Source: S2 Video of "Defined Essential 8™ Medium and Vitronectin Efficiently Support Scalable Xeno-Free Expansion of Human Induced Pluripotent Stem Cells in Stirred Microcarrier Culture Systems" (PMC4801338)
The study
The authors expand hiPS cells (Gibco line, from CD34+ cells of healthy donors) in Essential 8 medium on vitronectin-coated polystyrene microcarriers in stirred 50 mL spinner flasks, then test the cells' pluripotency and differentiation potential.

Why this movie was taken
It belongs to the directed cardiomyocyte differentiation test. Confluent microcarriers from a spinner flask, with cells still attached, were moved to a low-attachment plate and treated with a commercial cardiomyocyte differentiation kit. Filmed at day 10 of differentiation. Single view of cell-microcarrier aggregates in transmitted-light colour; no fluorescent marker is visible or described for this movie, so colours report no molecule. Microscope settings and frame interval are not stated, and no clock is printed. The label "Live" appears to come from the camera software. The first frame is mostly blank, apparently a recording artefact; some frames are repeats. Scale bar 100 µm.

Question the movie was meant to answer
At this stage of the differentiation protocol, what behaviour, if any, do the cell-microcarrier aggregates show over time?

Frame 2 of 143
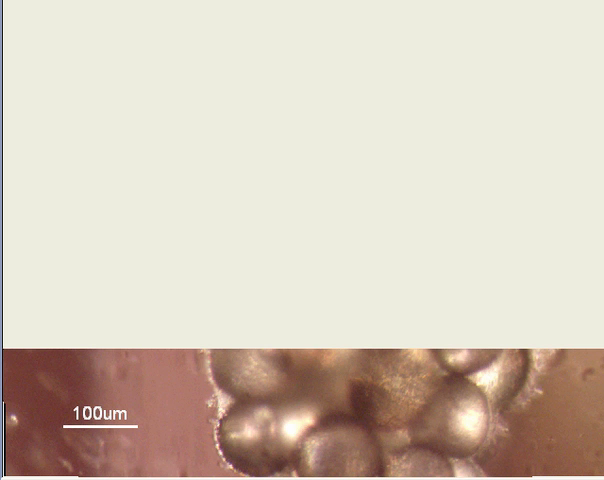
Human iPS-derived cells here bind polystyrene microcarriers into one composite tissue, which has had ten days of cardiomyocyte induction. The beads, the smooth refractile spheres roughly 100 µm across, are passive scaffold; the living part is the thin, ragged rim of cells along their outer edges and probably the denser, granular material filling the gaps between them. Vitronectin on the beads anchors the cells through integrins, and cells on neighbouring beads can adhere to each other, so bridging tissue could mechanically couple the whole cluster.

In other hiPS cultures, cardiac induction takes cells through mesoderm to cardiac progenitors, and spontaneous beating commonly starts at around days 7 to 12. Immature cardiomyocytes then depolarise on their own, calcium entry and release activate actin-myosin sarcomeres, and gap junctions spread the excitation. The movie tests whether this tissue has reached that stage: contraction should show as repeated shortening that tugs the rigid beads together and lets them recoil, whereas drift would carry the cluster along as a unit.

For now, the cluster is intact and cell-covered, but only its lower part was recorded in this frame. A single still cannot show contraction, and with no marker, cardiac identity remains unproven.

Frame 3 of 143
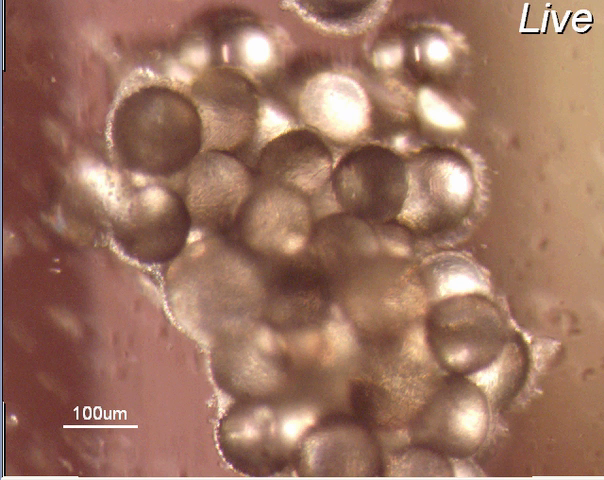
The cells have built one tissue across some two dozen beads, and now that the recording shows the whole aggregate, its mechanical layout can be read. Along one flank the cell layer runs from bead to bead as a continuous sheet, bridging the clefts instead of following each sphere inward, which fits cells adhering to one another as well as to vitronectin. Probably the sheet carries some resting actomyosin tension. The cell layer is uneven: thick over some outer beads, frayed or tufted on others. In the crowded middle, blurred material between beads may be thicker tissue, but overlapping, out-of-focus beads could look similar.

Because polystyrene barely deforms, any contraction should appear as beads shifting or rotating where these bridges shorten. A cell-coated bead just beyond the cluster, apparently separate, offers a reference for drift. The portion visible in both frames holds its position, so no contraction is evident yet; two frames cannot exclude a pause between beats.

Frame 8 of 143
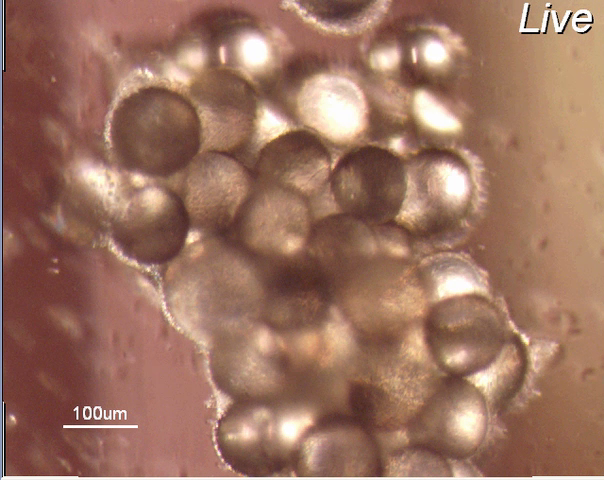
The tissue has made its first visible move, probably the onset of a contraction. After holding still, the whole aggregate shifts abruptly toward the flank that carries the continuous cell sheet and slightly away from the separate bead. The upper beads on the opposite side travel furthest, by roughly 4-6 µm, and those near the sheet about 2 µm. The lower beads are not a fixed base: they take part too, by about 2-3 µm, and the very lowest seem to lead only because the picture refreshes in bands. The separate bead stays put.

That still bead and the gradient argue against stage drift, which would carry everything equally. Because the beads are rigid, unequal displacement means that the spacing between them changed: the upper part narrowed by up to about 1% of its width. Cells bridging the beads are probably shortening and pulling on their integrin anchors. Since no bead clearly moves the other way, the aggregate is probably also tethered beside or beneath the sheet flank, or beyond the view, and swings toward that hold. Fluid flow pushing a tethered aggregate could look similar. Recoil to the starting positions, followed by repetition, would favour beating.

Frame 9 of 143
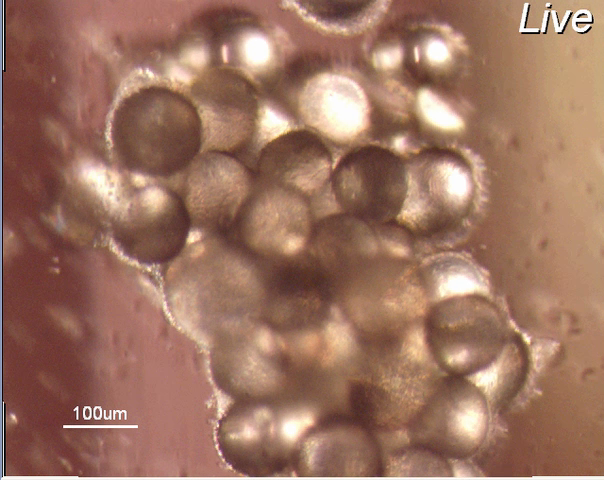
The tissue is now relaxing: one frame after the pull, the beads swing back away from the flank with the continuous cell sheet. The upper beads on the far side again move most, by roughly 3-5 µm, those next to the sheet about 1-1.5 µm and the lower beads about 1.5-2 µm. The separate bead stays essentially still. Because the same gradient runs in reverse, the spacing that narrowed has largely reopened, and most of the earlier displacement is recovered; about a micrometre, mainly away from the separate bead, is not.

A brief pull followed by prompt recoil fits a twitch better than drift or slow tissue compaction. In cardiomyocytes, calcium is pumped back into stores and out of the cell, myosin releases actin, and strained elements spring back. Here the recoil energy was probably stored in the cell bridges and their matrix. This strengthens the contraction reading, but a single cycle could still be a passing fluid disturbance. Repetition along the same path would argue for spontaneous beating.

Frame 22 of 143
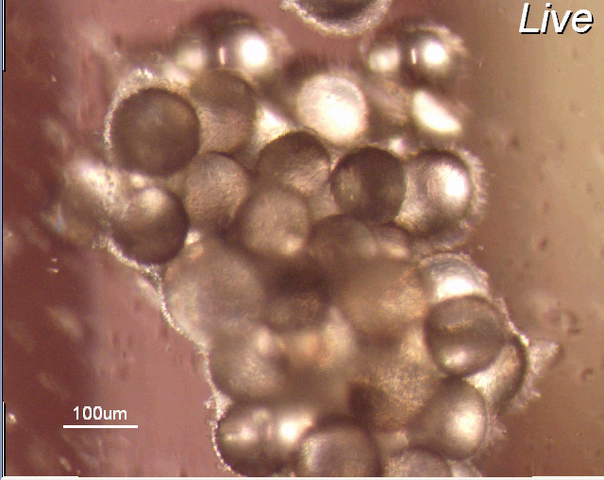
The tissue contracts a second time, following nearly the same path as before, which makes spontaneous beating the best reading. After the recoil, the beads mostly rest, apart from a creep of about a micrometre away from the separate bead; a slight shift then gives way to an abrupt pull toward the flank with the continuous cell sheet. The upper far-side beads travel about 4.5-6.5 µm and those nearest the sheet about 2 µm. The lower beads join in by about 2.5-3 µm, while the separate bead stays almost still.

The whole aggregate therefore answers together, with the largest swing at its upper far side. Shortening cells probably narrow it and swing it about some attachment near the sheet flank; the out-of-focus interior could hide the force source. The creep suggests that the aggregate settled slightly in its resting place after the first pull.

A long rest and an abrupt pull fit pacemaker-like cells depolarising slowly to threshold, then triggering calcium release and coordinated shortening. Passing fluid is less likely to repeat this pattern. The pulls are about 14 frames apart, but without frame timing no beat rate follows, and cardiac identity remains inferred.

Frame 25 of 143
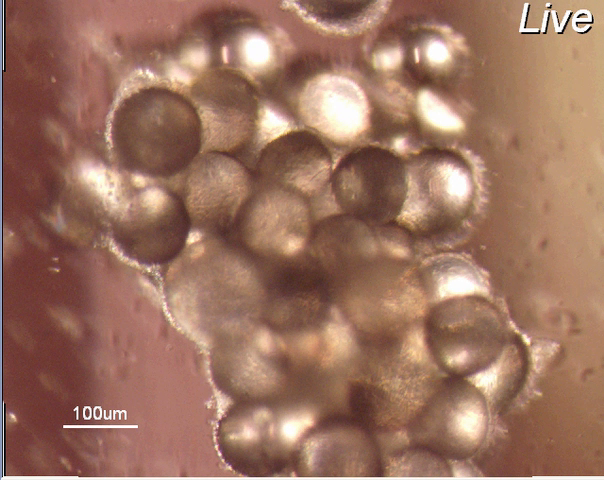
The tissue relaxes from its second contraction, completing a second pull-and-recoil cycle. The beads swing back away from the flank with the continuous cell sheet and slightly toward the separate bead. The upper far-side beads return about 4-6 µm, those nearest the sheet about 1.5-2 µm and the lower beads about 2-3 µm, which recovers most of the pull. The separate bead stays almost still.

The return comes in steps: the beads are roughly halfway back before the last frame carries them further. Most of the pull appeared within one frame, so release may be a little slower than shortening, although repeated frames make the exact timing unreliable. In hiPSC-derived cardiomyocytes, calcium is cleared from the cell slowly compared with adult animal heart cells [PMC4586503], which would delay cross-bridge detachment; that it sets the pace here is a guess. The bridges' elastic recoil, and probably drag from the medium, would also shape the return.

Two reversible cycles along one path strengthen the case for spontaneous beating, but movement alone cannot prove cardiac identity.

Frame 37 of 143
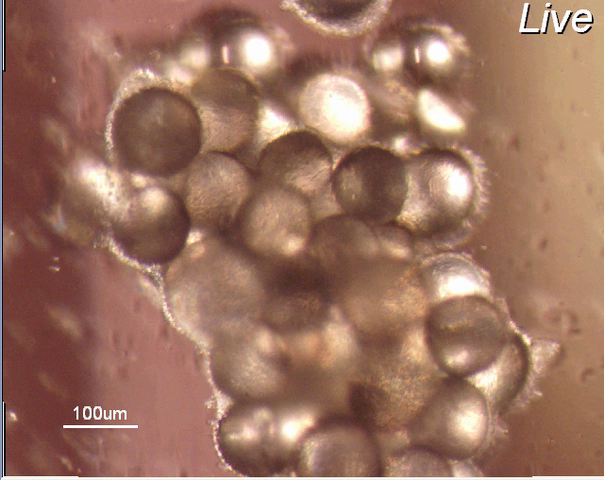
The tissue rests between contractions, with its upper beads settled in the relaxed position. At most the far-side beads creep back another micrometre or so early on, probably the last of the recoil. After that the bead spacing holds, and neither the lower cluster nor the separate bead moves.

This return to a stable baseline argues against progressive compaction and suggests that the cell bridges and their matrix act as an elastic spring. If these are immature cardiomyocytes, this pause is probably diastole: calcium stays low, few cross-bridges are engaged, and pacemaker-like cells drift toward threshold without visible shortening.

The first two pulls came about 14 frames apart, yet no third pull is evident 15 frames after the second. The rhythm may therefore be slightly irregular, as is common in young iPS-derived cardiac tissue, but repeated frames could also stretch the apparent pause. A third pull along the same path would further support spontaneous beating.

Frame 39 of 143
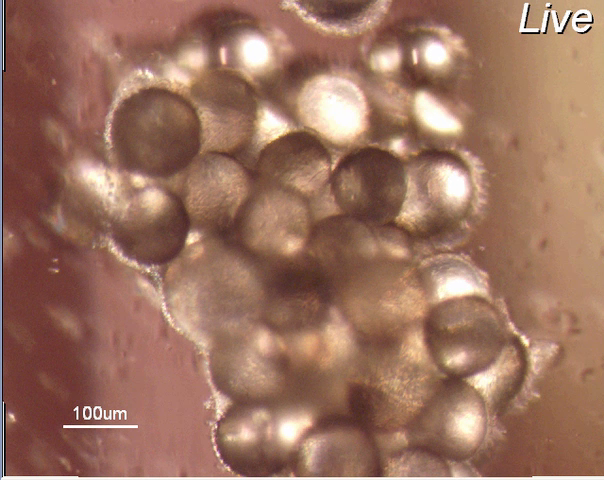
The tissue contracts a third time along the same path, strengthening the case for spontaneous beating. In the last frame the beads have shifted toward the flank with the continuous cell sheet and slightly away from the separate bead: about 3-5 µm for the upper far-side beads and the large bright bead between the two ends, and only about 1.5 µm near the sheet. The lower beads move by roughly 2-3 µm, and the separate bead stays still.

The recurring direction and gradient suggest that each beat engages the same cells and connections. Gap-junction coupling could excite a whole sheet together, but one contractile patch dragging passive neighbours would also fit. Because the lower beads move along with the rest, their motion cannot tell whether the cells around them contract or are simply carried.

This pull comes about 17 frames after the second, against 14 before, so the longer pause looks like a modestly delayed beat, not a lost one; repeated frames could account for part of the difference.

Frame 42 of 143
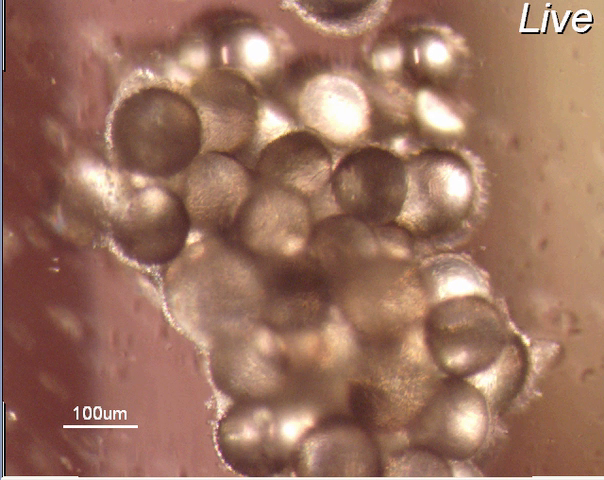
The tissue first finishes its third contraction and then relaxes. The beads go about 1-2 µm further toward the flank with the continuous cell sheet, so the pull reaches about 4.5-6.5 µm on the upper far side, close to the second beat, before they swing back. By the last frame the far-side beads and the large bright bead have recovered roughly 3.5-5 µm from that peak, about three quarters of it, those nearest the sheet about 1.5 µm and the lower beads about 2.5 µm. The separate bead does not visibly move.

Shortening is thus fast but graded, as expected if calcium rises and cross-bridges engage over a short time. A partial return also appeared in the second beat, so a last stretch of slower release may be a property of this tissue: calcium clearance and cross-bridge detachment may be uneven across cells, while medium drag slows elastic recoil of the bridges. Recovery along the established path again favours active shortening with elastic return over fluid disturbance, although it does not identify the contracting cells.

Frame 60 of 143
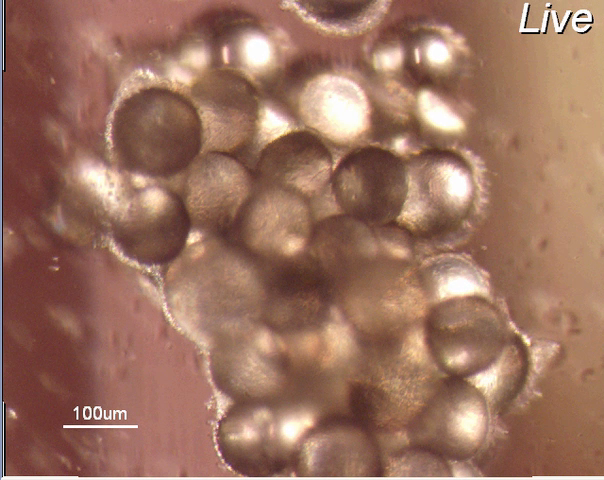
The tissue finishes relaxing from its third contraction, rests, and then contracts a fourth time and recoils, all within this interval. The last micrometre or so of the earlier recoil is recovered within a few frames, and the beads then hold their spacing. Near frame 55 they start to shift again toward the flank with the continuous cell sheet, reach their furthest point near frame 57 and are back at rest by frame 60. At that point the upper far-side beads have moved about 3.5-5 µm, the lower beads roughly 1.5-2.5 µm and those near the sheet about 1.5-2 µm, while the separate bead stays still.

The path and gradient match the earlier beats. The pull looks about a fifth smaller, but only one view falls near its peak, so a true maximum between views is as likely as a weaker beat.

This beat starts about 16 frames after the third, in line with the gaps of 14 and 17 before it. Pacemaker-like cells therefore keep firing at a nearly steady pace, and each impulse so far has produced a visible pull.

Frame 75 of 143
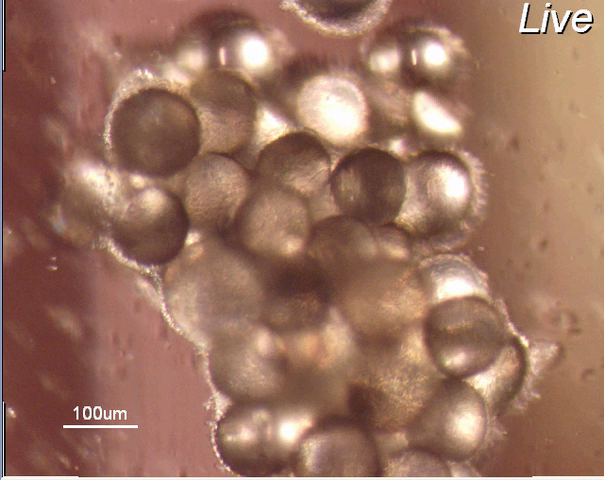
The tissue contracts a fifth time along the established path. The beads hold their resting positions through most of the interval, with under a quarter of a micrometre of change. They then begin to shift near frame 73 and reach the contracted position in the last frame. The upper far-side beads move about 4-6 µm toward the flank with the continuous cell sheet and slightly away from the separate bead, the lower beads about 2.5-3 µm and those nearest the sheet about 2 µm. The separate bead stays nearly still.

This pull comes about 18 frames after the fourth, so the rhythm continues without a lost beat. The gaps may be lengthening slightly, as could happen if pacemaker-like cells depolarise more slowly toward threshold, or if cooling or handling slows their ion channels and pumps; both causes are guesses, and repeated frames blur the timing.

The same pattern for the fifth time argues that the contractile cells and their bridges remain intact. Spontaneous beating remains the best reading, without proving cardiac identity.

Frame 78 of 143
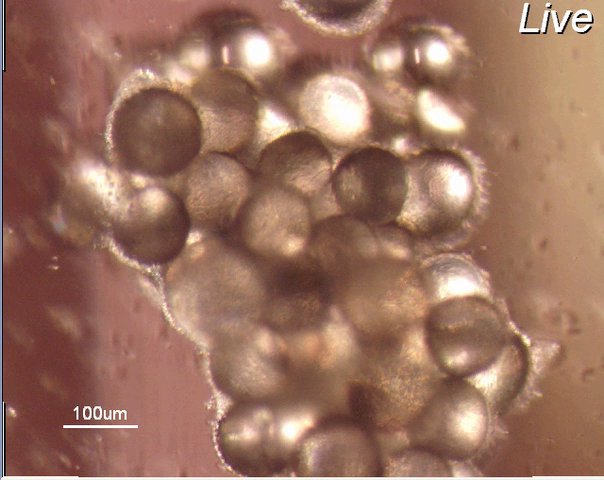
The tissue relaxes from its fifth contraction, closing another pull-and-recoil cycle. The beads swing back away from the flank with the continuous cell sheet. The upper far-side beads recover about 4-6 µm, nearly all of the pull, those nearest the sheet about 2 µm and the lower beads about 2.5-3 µm, while the separate bead stays essentially still. More than half of this return is already complete one frame after the pull, so the release is again quick but graded, as expected if cross-bridges detach while the stretched bridges and matrix recoil against the medium.

Recoil is more complete than three frames after the third pull first appeared, though that pull was still deepening then and repeated frames prevent a firm comparison of speed. This beat reached about the same size as the second and third, so the tissue shows no visible fatigue. Bead movement measures force only indirectly, however: a stiffer attachment or fewer recruited cells could change it without any change in the cells' own strength.

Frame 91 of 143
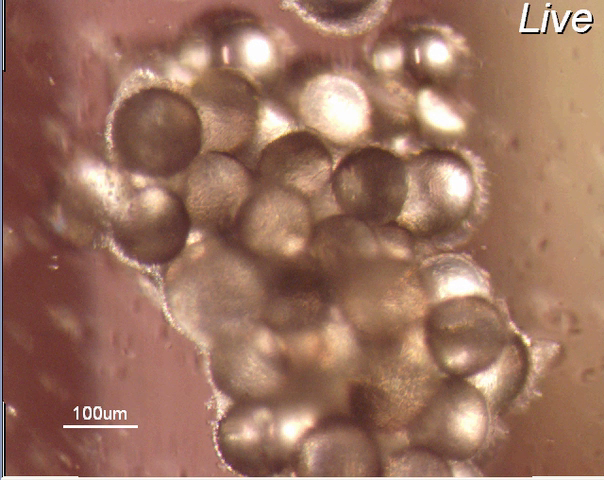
The tissue rests after its fifth contraction, and no sixth pull is visible. The beads keep their relaxed spacing, with only a fraction of a micrometre of leftover creep, and the separate bead stays still. After five pull-and-recoil cycles the aggregate is not visibly compacting, so the cell bridges and matrix still behave as a largely elastic spring.

This quiet has lasted about 16 frames since the fifth pull, within the usual gap of roughly 14-18, so it gives no sign of slowing or failure. A full-sized twitch is unlikely to have been missed, because each pull and recoil so far has taken several frames. If the cells are immature cardiomyocytes, they are probably in diastole, with low calcium and pacemaker-like cells drifting toward threshold. The next pull is due.

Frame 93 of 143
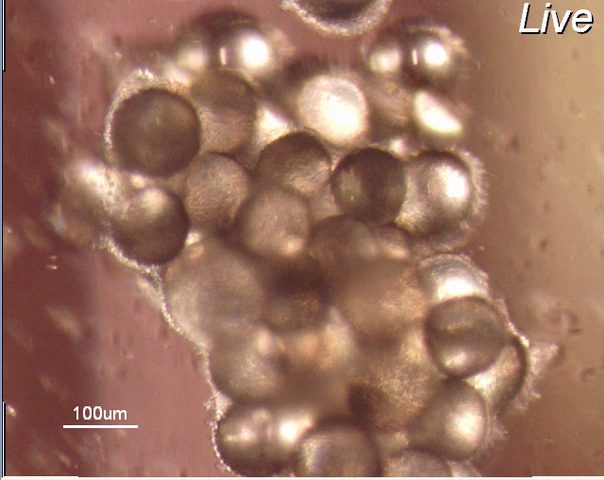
The tissue contracts a sixth time along the same path. In the last frame the beads have shifted toward the flank with the continuous cell sheet: the upper far-side beads by about 3.5-5 µm, the large bright bead by 3-4 µm and those nearest the sheet by about 1.5 µm. The lower beads move by about 2-2.5 µm, and the separate bead stays nearly still. The gradient is unchanged, so the same contractile cells and bridges probably drive each pull.

This pull comes about 18 frames after the fifth peaked, close to the preceding gap. The gaps so far, about 14, 17, 16-18 and 18 frames, describe a nearly regular rhythm that may be slowing slightly. Modest beat-to-beat variation is usual in spontaneously active iPS-derived cardiac tissue, and repeated frames could distort the gaps by a frame or so. Spontaneous beating remains the best reading, and cardiac identity is still inferred.

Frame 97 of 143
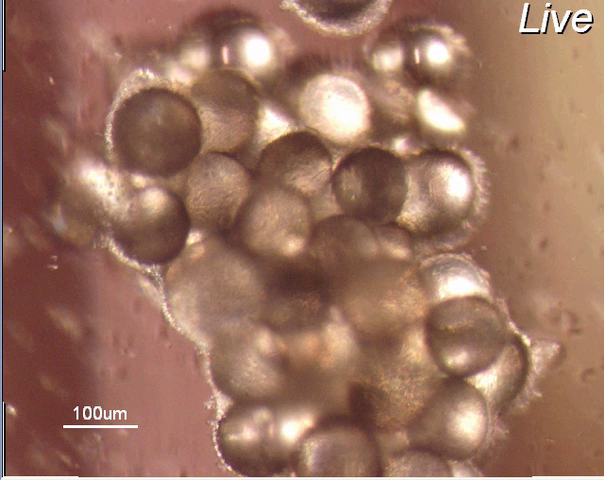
The tissue completes its sixth contraction and relaxes, so every pull seen so far has been followed by recoil. The beads first go about another micrometre toward the flank with the continuous cell sheet, bringing the upper far-side beads to about 4.5-6.5 µm from rest. Three frames after the pull appeared they have swung most of the way back, and they move little after that. From the peak, the upper far-side beads recover about 4-6 µm, the large bright bead about 4.5 µm, the lower beads about 2.5-3 µm and those nearest the sheet about 2 µm, while the separate bead stays nearly still.

The small extra shortening resembles the third beat, so contraction again takes more than one frame to develop. Any hold at the peak here rests on a repeated frame and does not show sustained tension. Recovery close to the size of the pull argues that the cell bridges still store and return elastic energy, with no obvious lasting shortening. The next interval will test whether the rhythm stays regular.

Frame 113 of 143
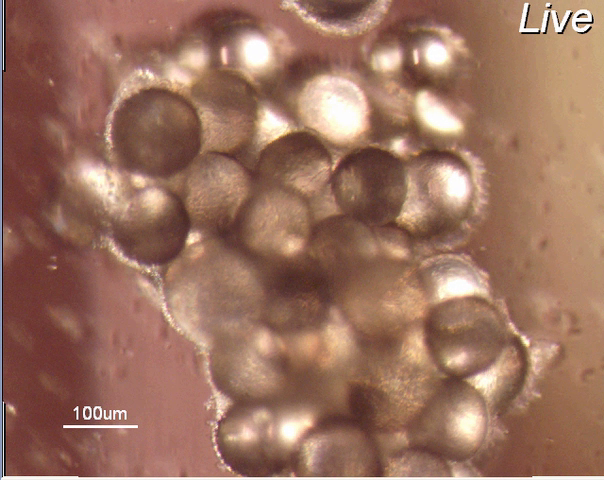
The tissue rests through most of this interval, then probably starts a seventh beat in the last view. Until then the beads hold their relaxed spacing, with no sign of slow compaction. In the last frame they sit closer to the flank with the continuous cell sheet, by about 1.5-3 µm on the upper far side and in the large bright bead, about a micrometre in the lower beads and about half that next to the sheet, while the separate bead stays still.

That displacement is about 40% of earlier pulls. The beads were at rest one frame before, and earlier recoils took longer than that, so it is probably the first shortening of a new contraction and not the tail of one already past; a weaker beat with fewer cells recruited remains possible.

The timing fits a beat: about 20 frames after the sixth pull first appeared, slightly longer than the earlier gaps of roughly 14-18. Pacemaker-like cells may therefore still be firing steadily but a little more slowly, though repeated frames limit this. Further shortening or a return to rest should decide between these readings.

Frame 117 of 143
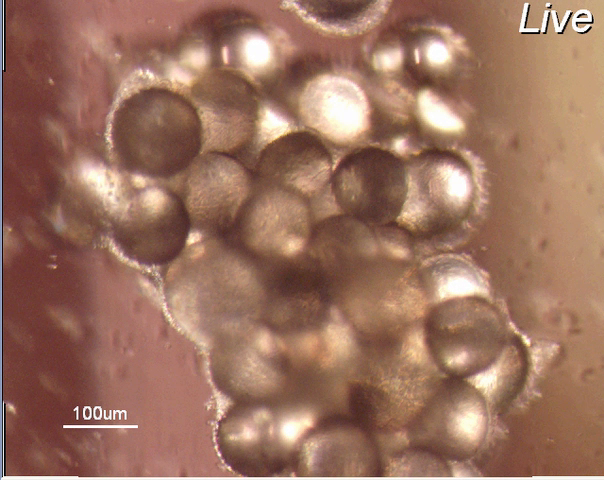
The tissue completes a seventh contraction and relaxes. The small displacement in the previous note was therefore the start of this beat, and a weak beat now looks unlikely. The upper far-side beads and the large bright bead move roughly 2.5-4 µm further toward the flank with the continuous cell sheet, for a total of about 4.5-7 µm, in line with earlier pulls; the lower beads reach about 2.5-3 µm. The upper beads hold there for about two frames, then all swing back almost to rest in the last frame, past where the interval began. The separate bead stays nearly still.

This beat's shortening spans at least two views, so contraction is fast but graded, as expected if calcium rises and cross-bridges engage over a short time, or if excitation spreads through coupled cells. The hold is supported by a fresh view of the upper tissue still contracted, so it could be brief sustained tension while calcium stays high. The large single-frame return that follows shows that bulk release can be about as quick as shortening. The remaining recoil, probably less than a micrometre, should return the cell bridges to rest.

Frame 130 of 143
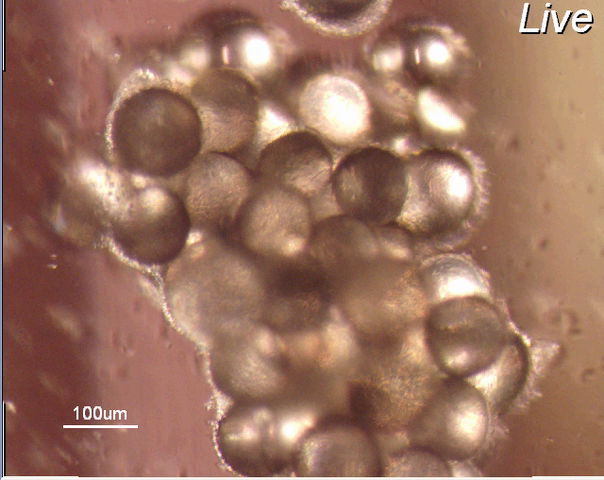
The tissue rests after its seventh contraction, with no eighth pull visible. The beads creep at most about half a micrometre further from the flank with the continuous cell sheet, mostly early on, then hold their spacing, while the separate bead stays still. The leftover recoil is as small as expected, so most cross-bridges had probably already detached by the previous note, leaving the cell bridges and matrix near their resting length.

About 17 frames have passed since the seventh pull began, within the usual gap of roughly 14-20, so this quiet is no sign of slowing or failure. If these are immature cardiomyocytes, they are probably in diastole, with low calcium and pacemaker-like cells drifting toward threshold. A pull soon would fit the rhythm; a much longer pause would be the first missed beat of the recording. Repeated frames still limit the timing.

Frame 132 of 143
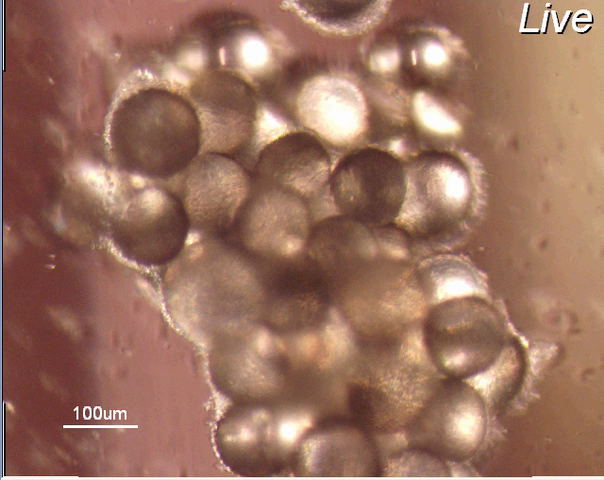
The tissue contracts an eighth time, on schedule and along the same path. The beads shift toward the flank with the continuous cell sheet and slightly away from the separate bead: the upper far-side beads by about 4-6.5 µm, the large bright bead by about 4.5 µm and those nearest the sheet by about 2 µm. The beads lower down on the far side follow by about 2.5-3.5 µm, including the lowest ones in view, while the separate bead stays still. The pull therefore weakens toward the lower end and the sheet flank but reaches the whole visible aggregate.

This pull comes about 19 frames after the seventh began. The last gaps have been roughly 18-20 frames, against 14-17 early on, with no beat missing, so a single dominant pacemaker region, slowing slightly, is the simplest guess; several regions taking turns could look the same. Similar size from beat to beat suggests that the same coupled cells are activated each time, with no visible fatigue. Cardiac identity is still inferred from the motion.

